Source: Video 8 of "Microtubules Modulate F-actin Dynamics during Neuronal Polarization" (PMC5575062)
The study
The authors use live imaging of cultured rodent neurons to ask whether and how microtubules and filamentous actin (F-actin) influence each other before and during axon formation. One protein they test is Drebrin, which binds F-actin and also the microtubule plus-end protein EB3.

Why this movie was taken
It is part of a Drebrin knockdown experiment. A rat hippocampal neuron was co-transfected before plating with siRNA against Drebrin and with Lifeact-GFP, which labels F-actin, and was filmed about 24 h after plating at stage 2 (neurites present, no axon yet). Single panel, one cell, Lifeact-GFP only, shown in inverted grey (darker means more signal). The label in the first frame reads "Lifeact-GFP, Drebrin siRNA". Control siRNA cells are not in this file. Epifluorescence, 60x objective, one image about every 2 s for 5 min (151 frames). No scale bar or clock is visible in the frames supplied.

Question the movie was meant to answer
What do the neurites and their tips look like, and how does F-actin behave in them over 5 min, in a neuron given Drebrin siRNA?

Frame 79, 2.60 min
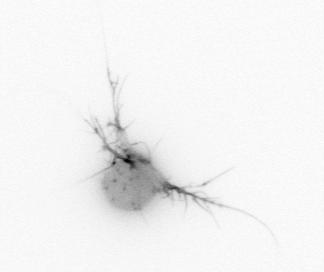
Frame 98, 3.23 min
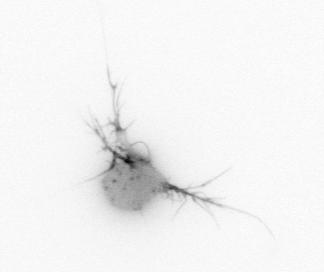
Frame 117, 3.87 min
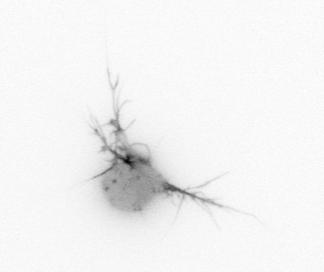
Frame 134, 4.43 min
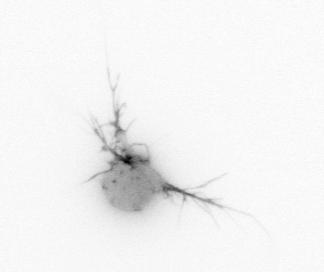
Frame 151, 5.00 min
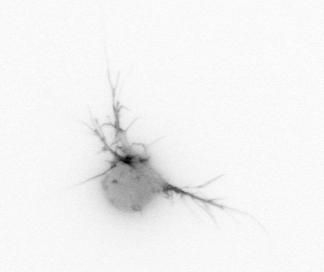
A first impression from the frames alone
An outward F-actin pulse runs along a thin process whose tip draws in as the pulse advances and re-extends as it fades. Seen: a compact Lifeact focus appears at the process base (about 2.27-2.60 min), becomes a curved band (3.23 min), then a dense streak that advances along the process until about 4.2 min and fades. The faint tip is shorter while the streak advances and longer again by 4.83-5.00 min. A new focus gathers near the same base from about 4.7 min. Known: actin waves in young hippocampal neurons travel outward, and the tip can retract as they approach, but they normally arrive as a growth-cone-like swelling. Inference: this could be a wave reduced to a bundle, without a branched meshwork, or a contracting and sliding bundle. It starts at the soma cortex and may repeat (about 2.4 min between the two foci, from only two events). That would be an unusual form of actin delivery in a cell given Drebrin siRNA. There is no control, so the link to Drebrin is open.

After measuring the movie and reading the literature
Actin streak travels along a thin neuron process
In one young neuron given Drebrin siRNA, bright actin gathers where one hair-thin process meets the cell body, advances a few micrometres outward as a streak and partly fades, which resembles a small version of the actin waves already known in these neurons.

First, what is missing. The link to Drebrin needs matched control siRNA cells, and there is no such movie; control cells in the other movies were looked at in sampled frames only, with no kymograph. The mechanism needs photoactivation, inhibitors or a volume marker. None of these tests could be run.

What is seen is one event, in 1 of 5 processes measured in one cell. A thin process leaves the left flank of the soma throughout the movie. From about frame 60 a Lifeact focus builds where it meets the neighbouring neurite, becomes a curved band, then a dense streak that advances along the process. Successive segments brighten in order and then dim, weaker with distance, and the front moves at 0.71 px per frame between frames 86 and 124. That is 1.7 um/min by the figure legend, whose 5 um bar would make the soma implausibly small, or 3.4 um/min if the bar is 10 um. The soma does not drift and its brightness is steady.

Several measurements go against the first reader's wording. The rear does not clear: signal behind the front stays above baseline and the base brightens again after frame 112. It is a streak that partly fades rather than a clean pulse. The tip shortens by less than 1 um, depends on the threshold, and was equally short at the start. All 4 other processes measured also shorten over an overlapping period, so a local link between streak and tip is not supported. Recurrence is a base brightening without a second front.

The best explanation, about 50% likely, is a small outward actin wave of the known kind. The nearest paper I opened, PMC13538037, describes somatic actin patches, retraction of neurites and entry of the wave into one neurite; PMC5741660 and PMC4805541 give 2-3 um/min. The main rival, about 35%, is a side filament zipping or sliding along the process: a linking filament is visible, and the streak is blunt and slightly bowed.

Fig. 6a shows this cell, but its kymograph is on another neurite; I found no description of the streak in Fig. 6, the passages read or the supplement text. In Video 9, 1 of 7 mutant-cell processes, in the EB3DeltaC cell, shows a similar streak. What is left as new is only the setting: a bundle-like streak in a very thin process of one Drebrin siRNA cell.

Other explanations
1) A pre-formed bundle or side filament from the neighbouring neurite zips or slides along the process: about 35%. For: a linking filament becomes the dense band (frames 60-111), the streak is blunt and slightly bowed (122-128), and signal behind the front stays above baseline. Against: each bin dims after its peak and base excess dips as distal excess rises.
2) Myosin-driven contraction bunching actin: about 8%. For: tips draw in. Against: the dense front moves outward and integrated signal at 34-42 px triples.
3) Focus or tilt: about 5%. For: one epifluorescence plane, slow loss of sharpness at the right neurite. Against: ordered peaks at similar width, mostly steady soma puncta.
4) Membrane or volume bulge: about 2%; no volume marker, so untested.

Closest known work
Nearest: PMC13538037 (opened, passages): somatic actin patches seed a wave, neurites retract as it forms, it enters one neurite, patches rebuild; 2.6 waves/h. Same: start at the soma edge, cell-wide shortening, one process entered. Differs: growth cone activated at arrival, ~25 min cycle, no Drebrin manipulation in the passages read.
PMC5741660 (opened, passages): 2-3 um/min, growth cone retracts toward the wave and merges, retraction needs myosin II; here no merging and no growth-cone shape.
PMC4805541 (opened, passages): 2-3 um/min, growth-cone-like waves.
PMC5372798 (opened, passages): narrower neurites have shorter wave intervals (27 vs 91 min).
PMC12457675 (opened, passages): actin dynamics at narrow tips too.
PMC6893363 (opened, Drebrin passages): somatic F-actin puncta and Drebrin mutants.
PMC8960877 (abstract only): filopodial actin cores twist and buckle.
Left as new: only the setting, i.e. a bundle-like outward streak in a filopodium-thin process of one Drebrin siRNA cell.

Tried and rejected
Drift, repeated frames, bleaching: rejected; focus: unlikely. Tip draw-in specific to the streak: not supported (4 of 4 other processes shorten). Recurrence at ~2.4 min: only base brightening. Compact pulse that clears behind: not supported. Kymographs of 11 other processes (4 main movie, 7 Video 9): mostly stationary or inward features; the EB3DeltaC lower process has one outward streak, and in the main movie's upward neurite the edge of the dense zone draws in and then moves out, not followed further. Video 6 streak: moves inward. Not run: control kymographs, because the call limit was reached.

